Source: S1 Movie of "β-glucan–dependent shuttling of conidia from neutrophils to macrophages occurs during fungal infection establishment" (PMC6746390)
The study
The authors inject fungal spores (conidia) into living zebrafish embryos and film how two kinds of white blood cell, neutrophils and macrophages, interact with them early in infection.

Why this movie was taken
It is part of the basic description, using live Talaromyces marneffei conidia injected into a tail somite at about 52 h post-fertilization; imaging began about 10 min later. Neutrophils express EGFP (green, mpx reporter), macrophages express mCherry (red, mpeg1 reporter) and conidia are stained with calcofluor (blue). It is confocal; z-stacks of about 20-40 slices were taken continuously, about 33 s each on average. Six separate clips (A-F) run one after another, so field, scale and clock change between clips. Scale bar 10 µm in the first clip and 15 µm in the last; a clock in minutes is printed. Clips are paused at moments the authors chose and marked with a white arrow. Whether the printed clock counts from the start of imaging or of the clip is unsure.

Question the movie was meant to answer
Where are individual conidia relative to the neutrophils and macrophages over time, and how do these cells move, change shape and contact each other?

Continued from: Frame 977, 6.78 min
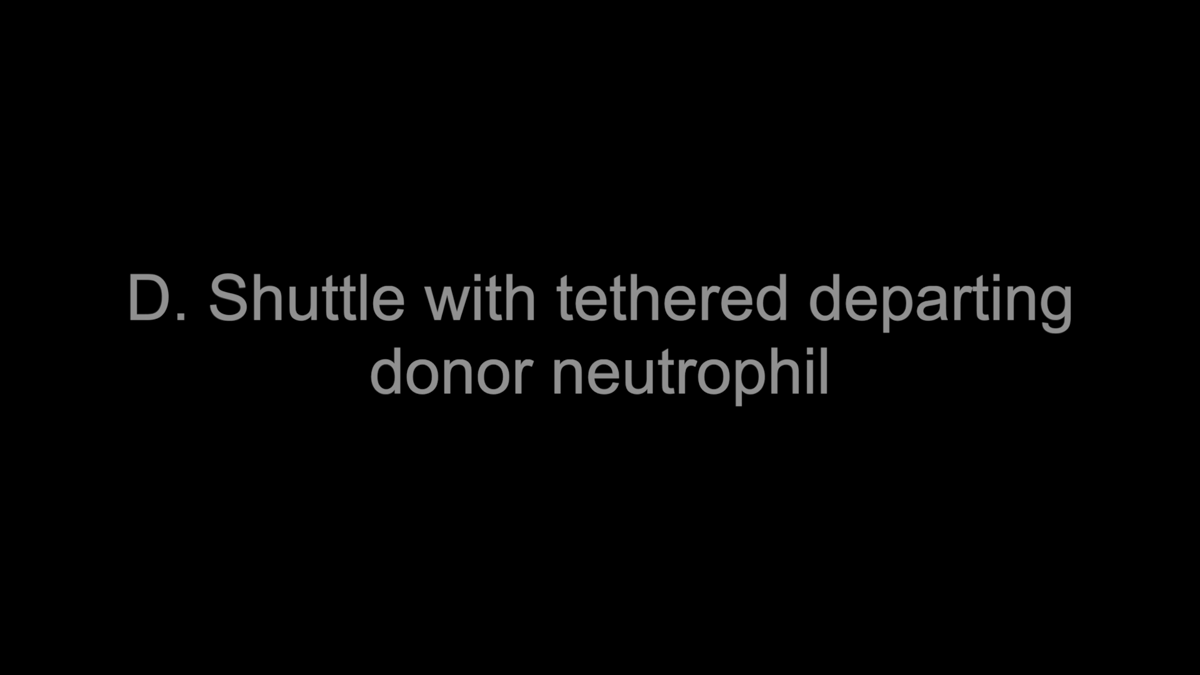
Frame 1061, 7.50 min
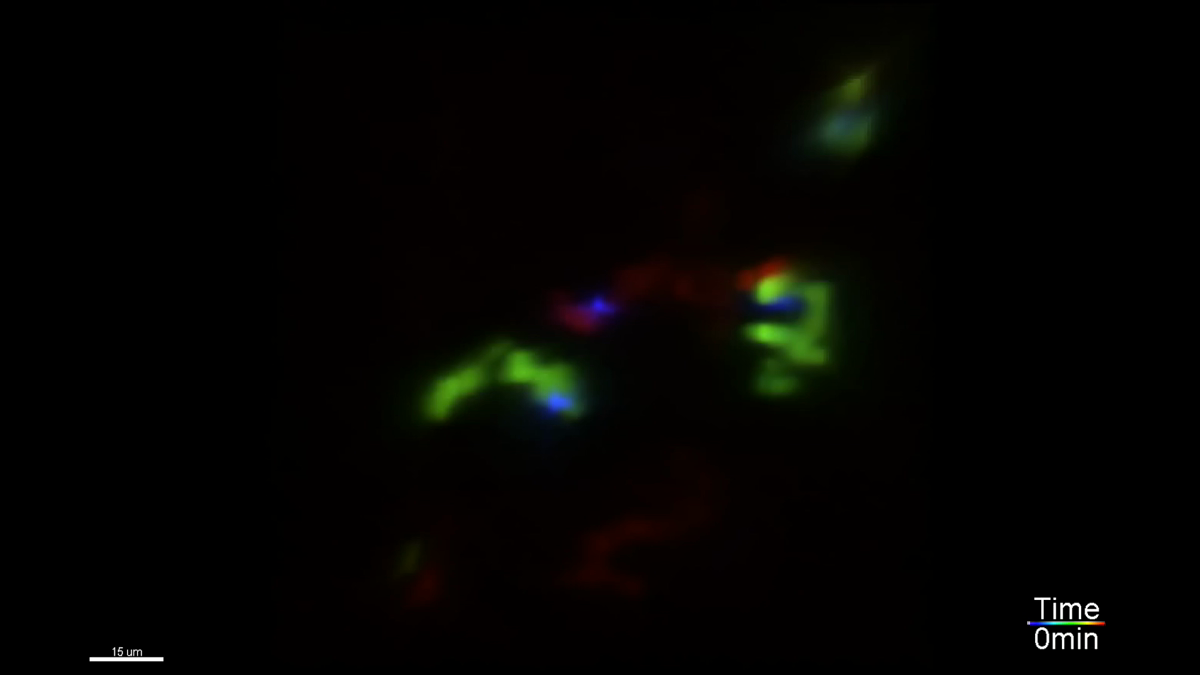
The fourth encounter opens before any obvious handover, with conidia already associated with both cell types. A curved EGFP-positive band about 33 µm long, either one stretched neutrophil or two end to end, has a spore at one tip, the rim position seen in earlier donors, but no macrophage visibly touches that tip yet.

A second neutrophil, folded into several lobes, has calcofluor in a cleft between two of them. The lobes may be pseudopods closing around a spore, or cytoplasm displaced by a phagosome. A macrophage presses against one of these lobes, so this neutrophil is the likelier donor on present contact alone.

Between the two neutrophils, an mCherry-positive cell overlaps another conidium, so this macrophage may have acquired its spore independently or through an unseen transfer. Dim mCherry links it toward the lobed neutrophil, but one long macrophage and several adjacent ones would look alike. No EGFP tether is evident.

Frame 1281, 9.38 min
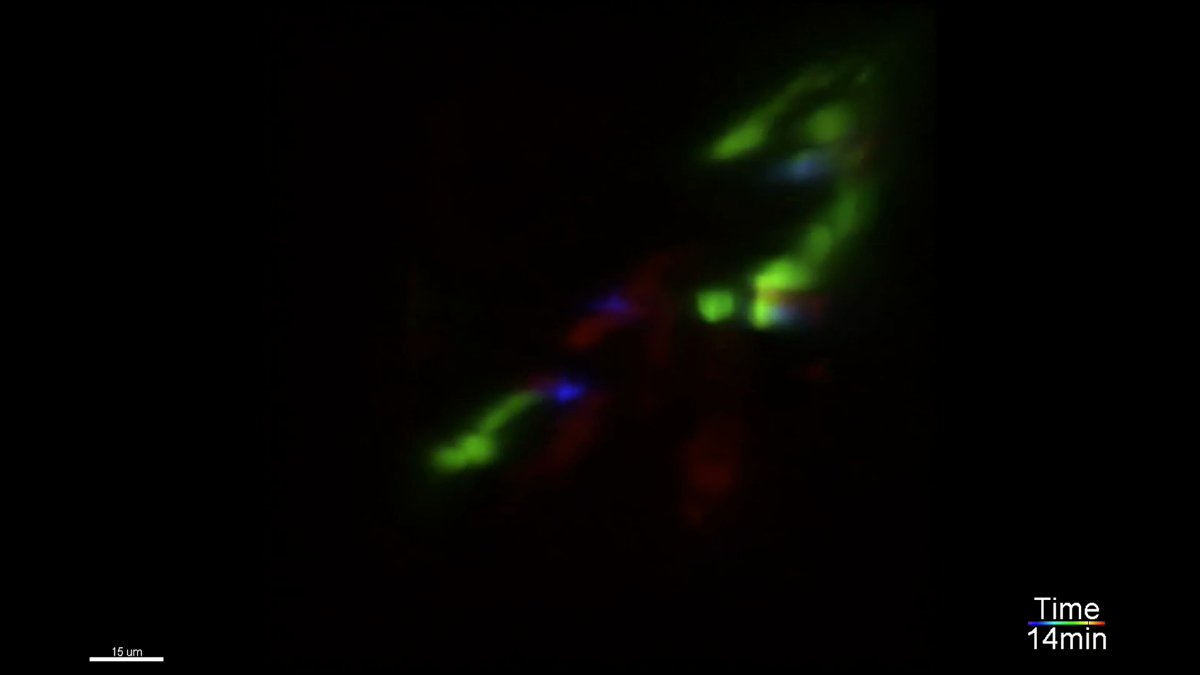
The neutrophil crawls away and leaves its spore in a macrophage's grasp, staying linked to the site by a drawn-out tail. The original EGFP band was two cells: one leaves by 6 min, and the other keeps the conidium at its rim. The spore-bearing macrophage touches this neutrophil from about 2 to 8 min without taking the spore. A slender macrophage has reached the spore by 12 min. During the next minute the spore comes clear of the donor's EGFP, and by 14 min the donor's centre has moved about 14 µm while the spore has hardly shifted.

The EGFP tail, about 12 µm long, stops just short of the spore, which has mCherry on two sides. Transfer is therefore well advanced while the tether persists, favouring leftover uropod adhesion, although the hidden sequence between time points leaves a role in transfer possible.

I favoured the lobed neutrophil as donor, but this one is the clearer case. The lobed shape was at least two cells: one moves off, leaving its spore over mCherry with no EGFP at 5 to 7 min, but a neutrophil covers it again from 8 min. That spore barely moves, so phagocytes passing over it would explain this as well as a handover.

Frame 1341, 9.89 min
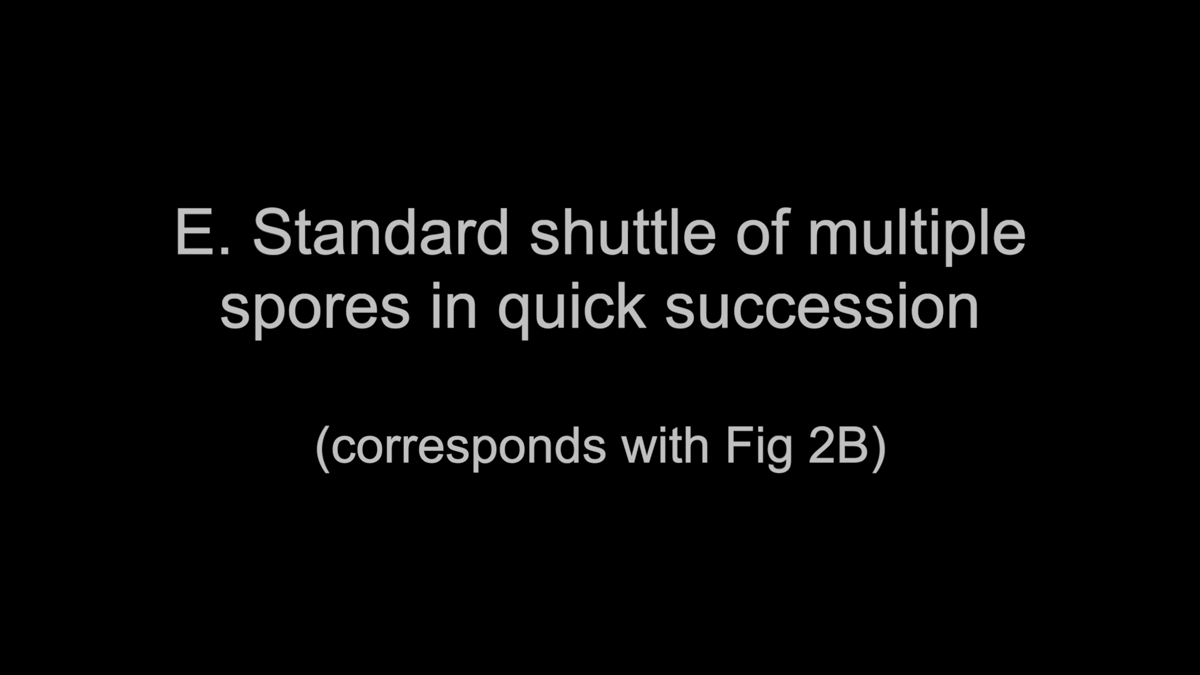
The donor neutrophil lets go of its handover site while the clock still reads 14 min: within one stack its EGFP edge goes from about 7 to 17 µm away from the spore as the tail draws in. The cell then rounds up by 16 min while the conidium stays against the macrophage. No EGFP is visible at the spore, so clean uropod withdrawal, probably by myosin contraction once adhesion failed, fits better than a torn fragment, though a small or quenched remnant could be missed.

In the crowded group, another neutrophil covers a spore at 14 to 15 min, then stretches away and has separated by 17 min with no visible tether. This does not make a convincing second handover. The conidium stays where it was, beside a macrophage but with little mCherry over it, and it had already overlapped mCherry without EGFP at 5 to 7 min. A stationary spore, perhaps not inside any cell, over which neutrophils and macrophages pass in turn fits at least as well. The uppermost spore still overlaps EGFP.

A title now introduces a "standard" shuttle of several spores. "Standard" probably means no lasting tether; the next test is whether one donor and one recipient exchange them all.

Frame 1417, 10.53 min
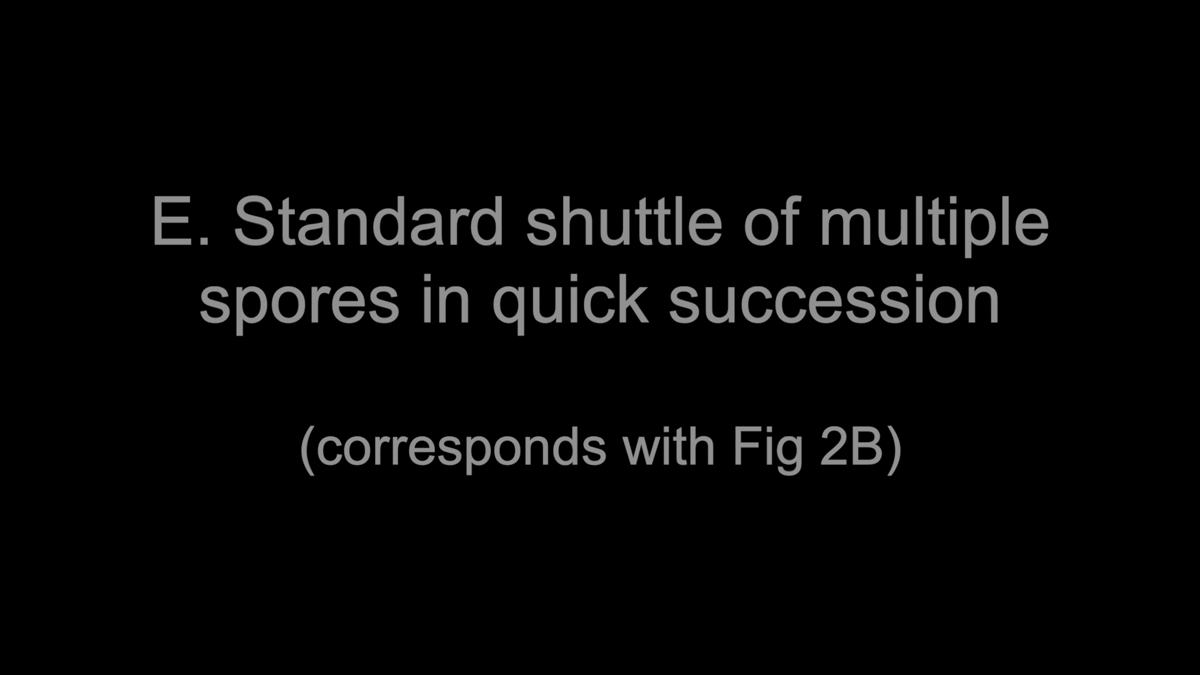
No cells are visible in this interval, because the title of the fifth encounter stays up throughout, so nothing new can be said about the neutrophils, macrophages or spores.

The wording "in quick succession" does sharpen what to look for. It suggests that the spores cross one after another rather than as a single clump. If a neutrophil holds each conidium in its own phagosome or at its own patch of surface, the spores should leave separately, perhaps through one lasting contact with a macrophage. If they share one phagosome or stick together, they should move as a unit. Closely spaced handovers from one neutrophil would suggest that the cell, or its contact with the macrophage, has entered a state that favours release. Spores passing from different neutrophils would point instead to an especially active recipient. Whether the donor stays bright and motile afterwards will again test whether it survives giving up its load.

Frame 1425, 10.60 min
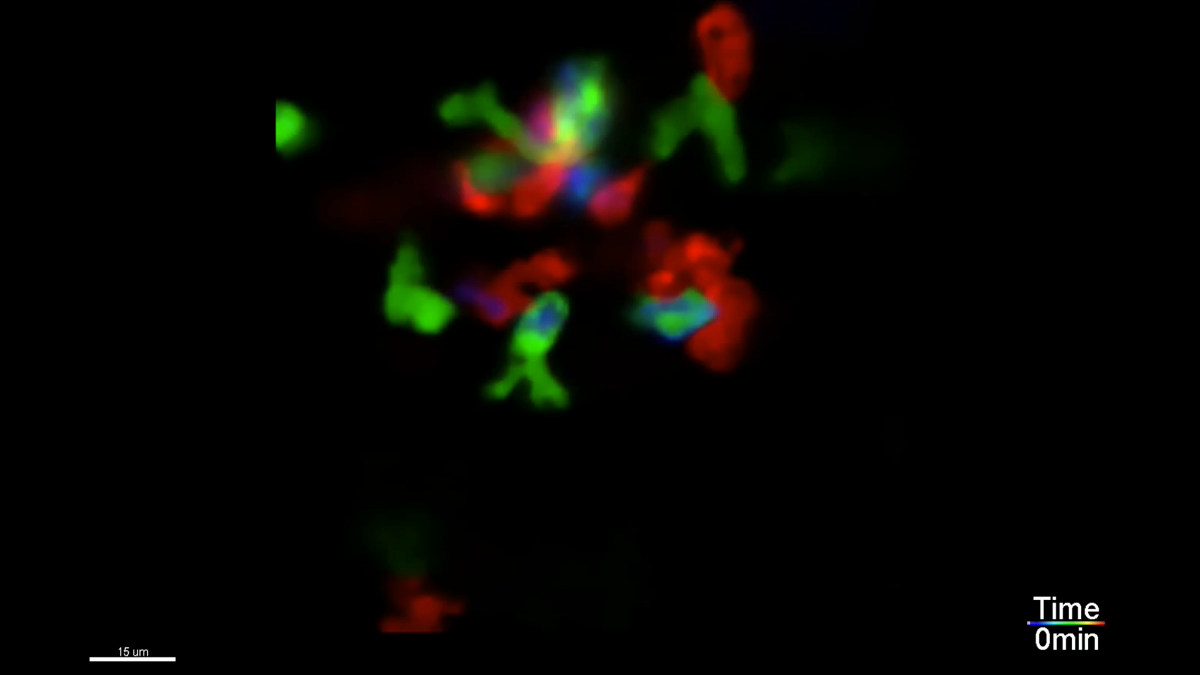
The fifth encounter opens with several neutrophils already loaded with spores and pressed against macrophages, so more than one cell could be the multi-spore donor. The clearest internalisation so far is in a forked neutrophil about 20 µm long: EGFP rims a calcofluor-positive area roughly 5 µm long, as expected if cytoplasm surrounds a phagosome, perhaps holding more than one conidium. Its two branches, probably pseudopods, point away from a macrophage that meets the spore-bearing end, so the load may lie toward the rear, as in earlier donors. That macrophage already overlaps calcofluor at its far end.

A compact neutrophil nearby has calcofluor across much of its body, suggesting several spores, and nestles against a large lobed macrophage or a tight pair. Its load and broad contact make it the likelier donor, though this is a guess. In the crowded group, calcofluor overlaps both cell types, but stacking in depth obscures ownership. No tether is evident.

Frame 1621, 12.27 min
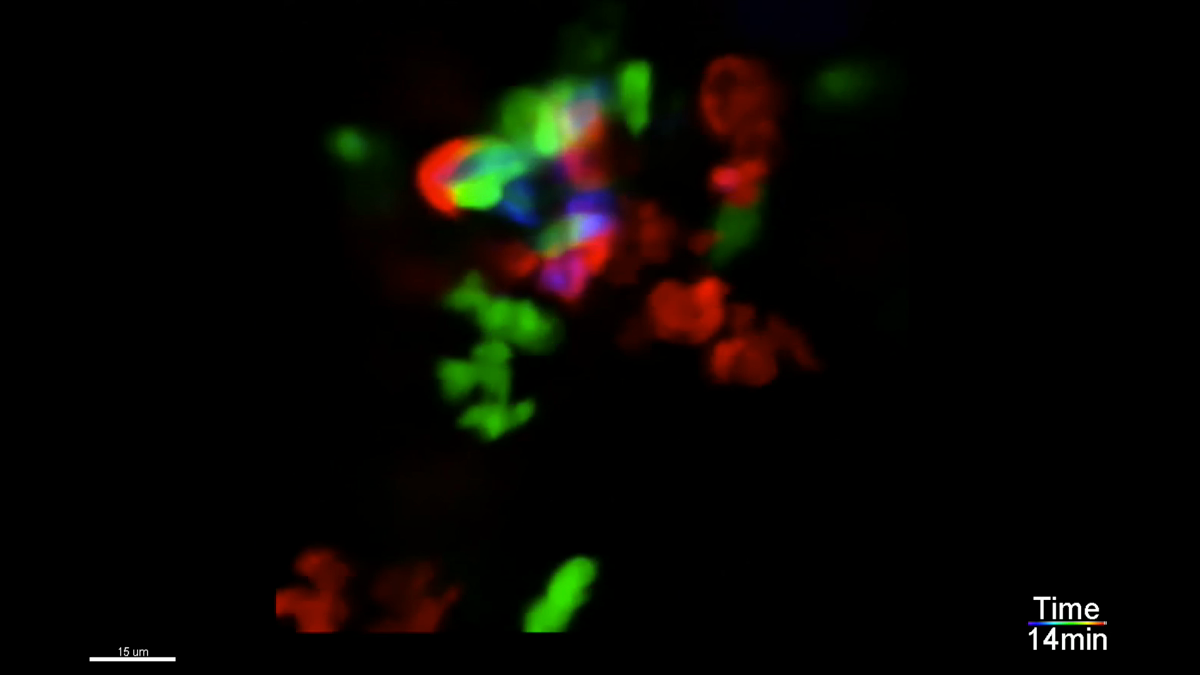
The forked neutrophil gives up its spores to the macrophage at its loaded end, apparently in stages. At 3 min it has rounded up around its calcofluor load, pressed against the macrophage, which already holds calcofluor of its own. The load stays within EGFP until about 5 min. Between 5 and 7 min mCherry spreads over it although the spores themselves hardly shift, so the macrophage is probably pushing membrane around them while they are still at the neutrophil's end. Part of the load then joins the macrophage body, and a last spot stays at the junction until 9 min. By 10 min the cells have parted without a visible tether and all the calcofluor lies in the rounded macrophage. Staged release could mean separately held spores, but a shared phagosome opening outward or a surface cluster could also let them go one at a time. The number transferred is uncertain because this macrophage was already loaded.

The donor stays bright, keeps branching and can be followed until about 13 min with no visible spore, although other neutrophils pass close by. I guessed wrongly that the compact neutrophil was the likelier donor: it appears to carry its load away from the large macrophage into the crowd, where an mCherry crescent later cups another calcofluor-bearing neutrophil.

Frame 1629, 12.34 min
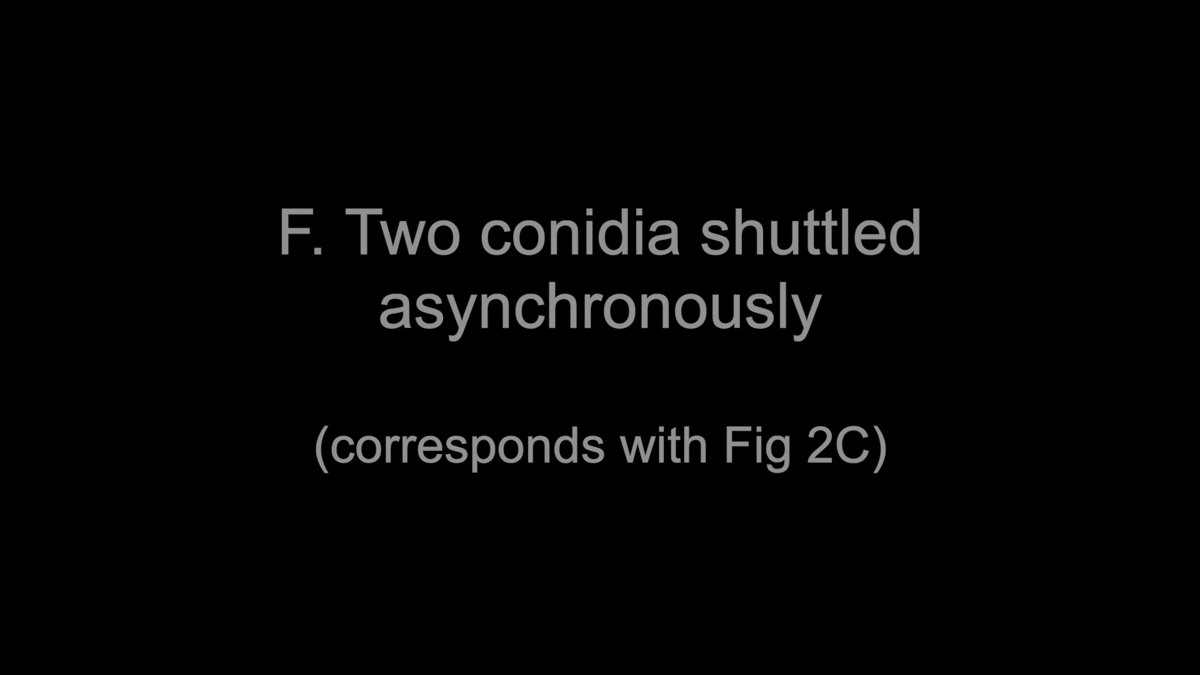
No cells are visible at the end of this interval. The fifth encounter closes at 14 min with calcofluor still over the likely recipient macrophage, and with the neutrophils just below it bright and free of visible spores. In the crowd, a macrophage still cups a calcofluor-bearing neutrophil, so the clip stops too soon to tell a coming handover from simple close contact or engulfment of the neutrophil itself.

A title introduces two conidia shuttled "asynchronously", which probably means a longer gap between crossings than the "quick succession" before. If one neutrophil donates both, a gap would suggest that each spore is held and released separately, and that giving up one does not commit the cell to releasing the rest. What happens in between matters: unbroken contact would point to a delay at the second spore's own site, such as slow release or uptake, whereas separation and a new contact would make each crossing an independent encounter. Two donors or two recipients would also fit the wording.

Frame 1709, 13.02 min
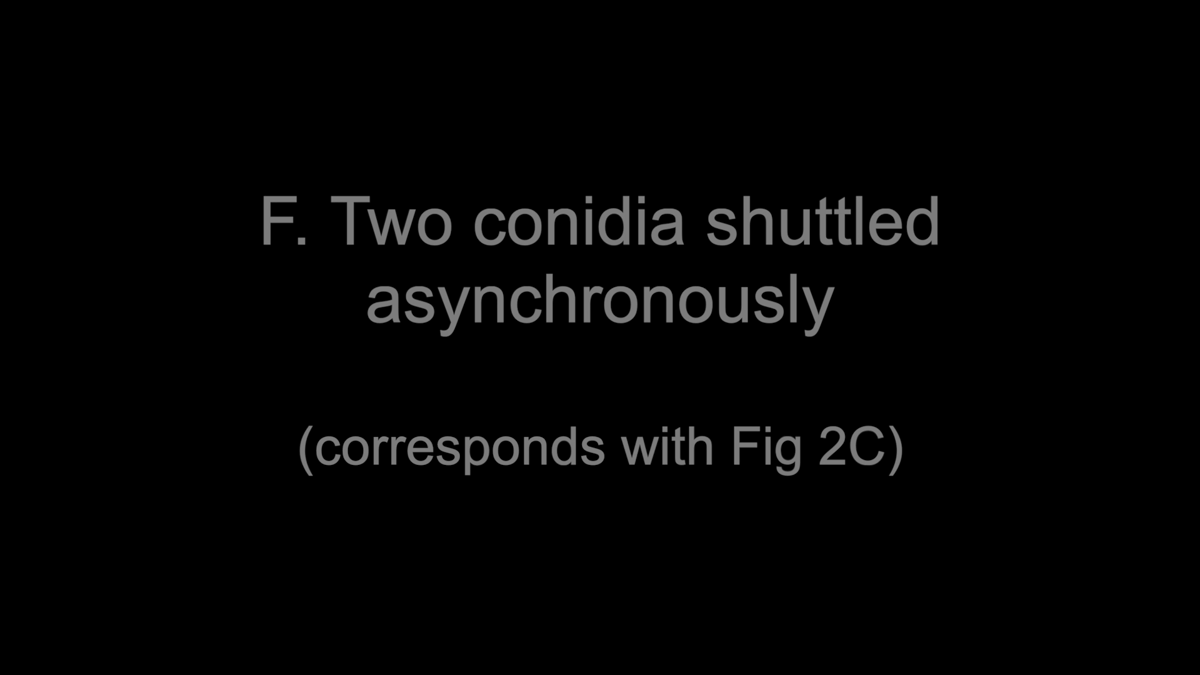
No cells are visible in this interval, because the title of the sixth encounter stays up throughout, so there is no new evidence about the neutrophils, macrophages or spores.

The wait is a chance to set out what a delay could show. Asynchrony alone will not settle how a neutrophil stores its load, because spores in one phagosome that opens to the outside, or clustered on the cell surface, could also leave at different times. Stronger evidence would be two conidia clearly apart in one neutrophil beforehand, with the second staying in place and still surrounded by EGFP after the first has gone. Each z-stack takes about half a minute, so only a gap longer than that can be read as a real delay between crossings.

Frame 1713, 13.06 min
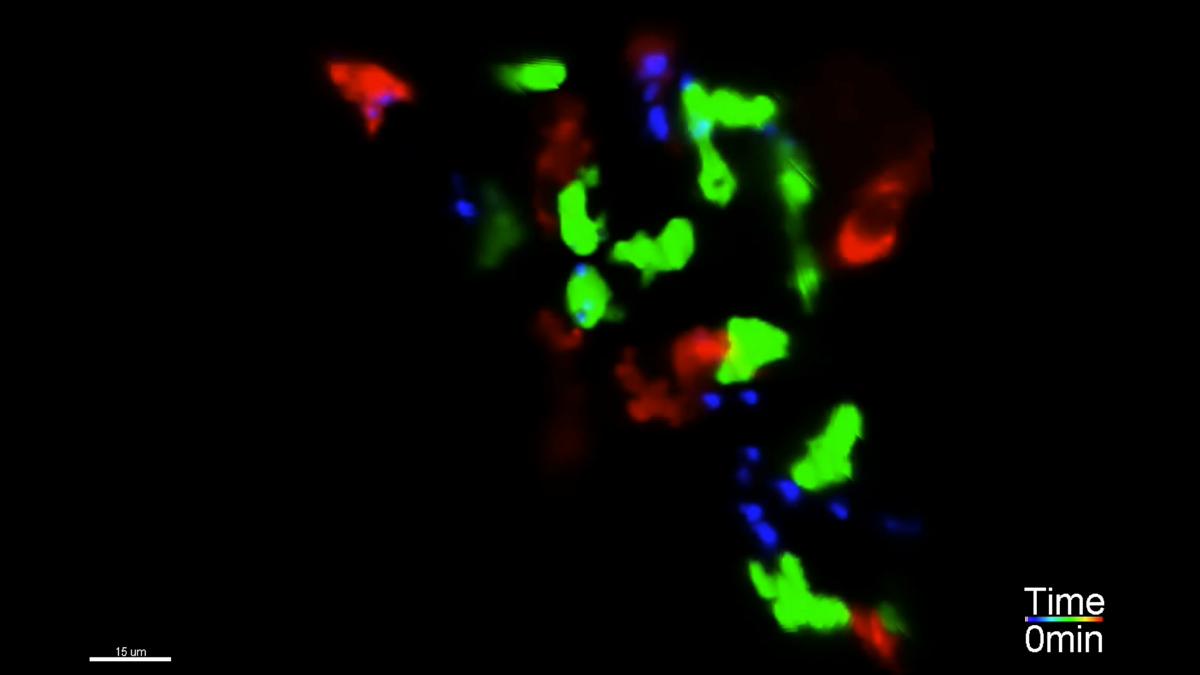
The sixth encounter opens with a neutrophil that already carries conidia in separate places, the arrangement needed to test for independent release. This compact cell, about 12 µm long, has one calcofluor spot at its upper rim and two close together near its lower end, roughly 8 µm away, so its spores probably do not all share one phagosome. The lower ones overlap EGFP, suggesting uptake, while the rim spore could be attached outside. A dim macrophage lies at or very near the lower end, making this neutrophil my likeliest donor, though that is a guess.

A branched neutrophil, or two overlapping cells, also carries calcofluor at two points, but no macrophage clearly touches them. Elsewhere, a macrophage presses broadly against a neutrophil without visible spores, and at least two other macrophages overlap calcofluor, so they may have acquired spores directly or earlier. Many conidia still lie outside labelled cells, leaving direct macrophage uptake possible too. No tether is evident.

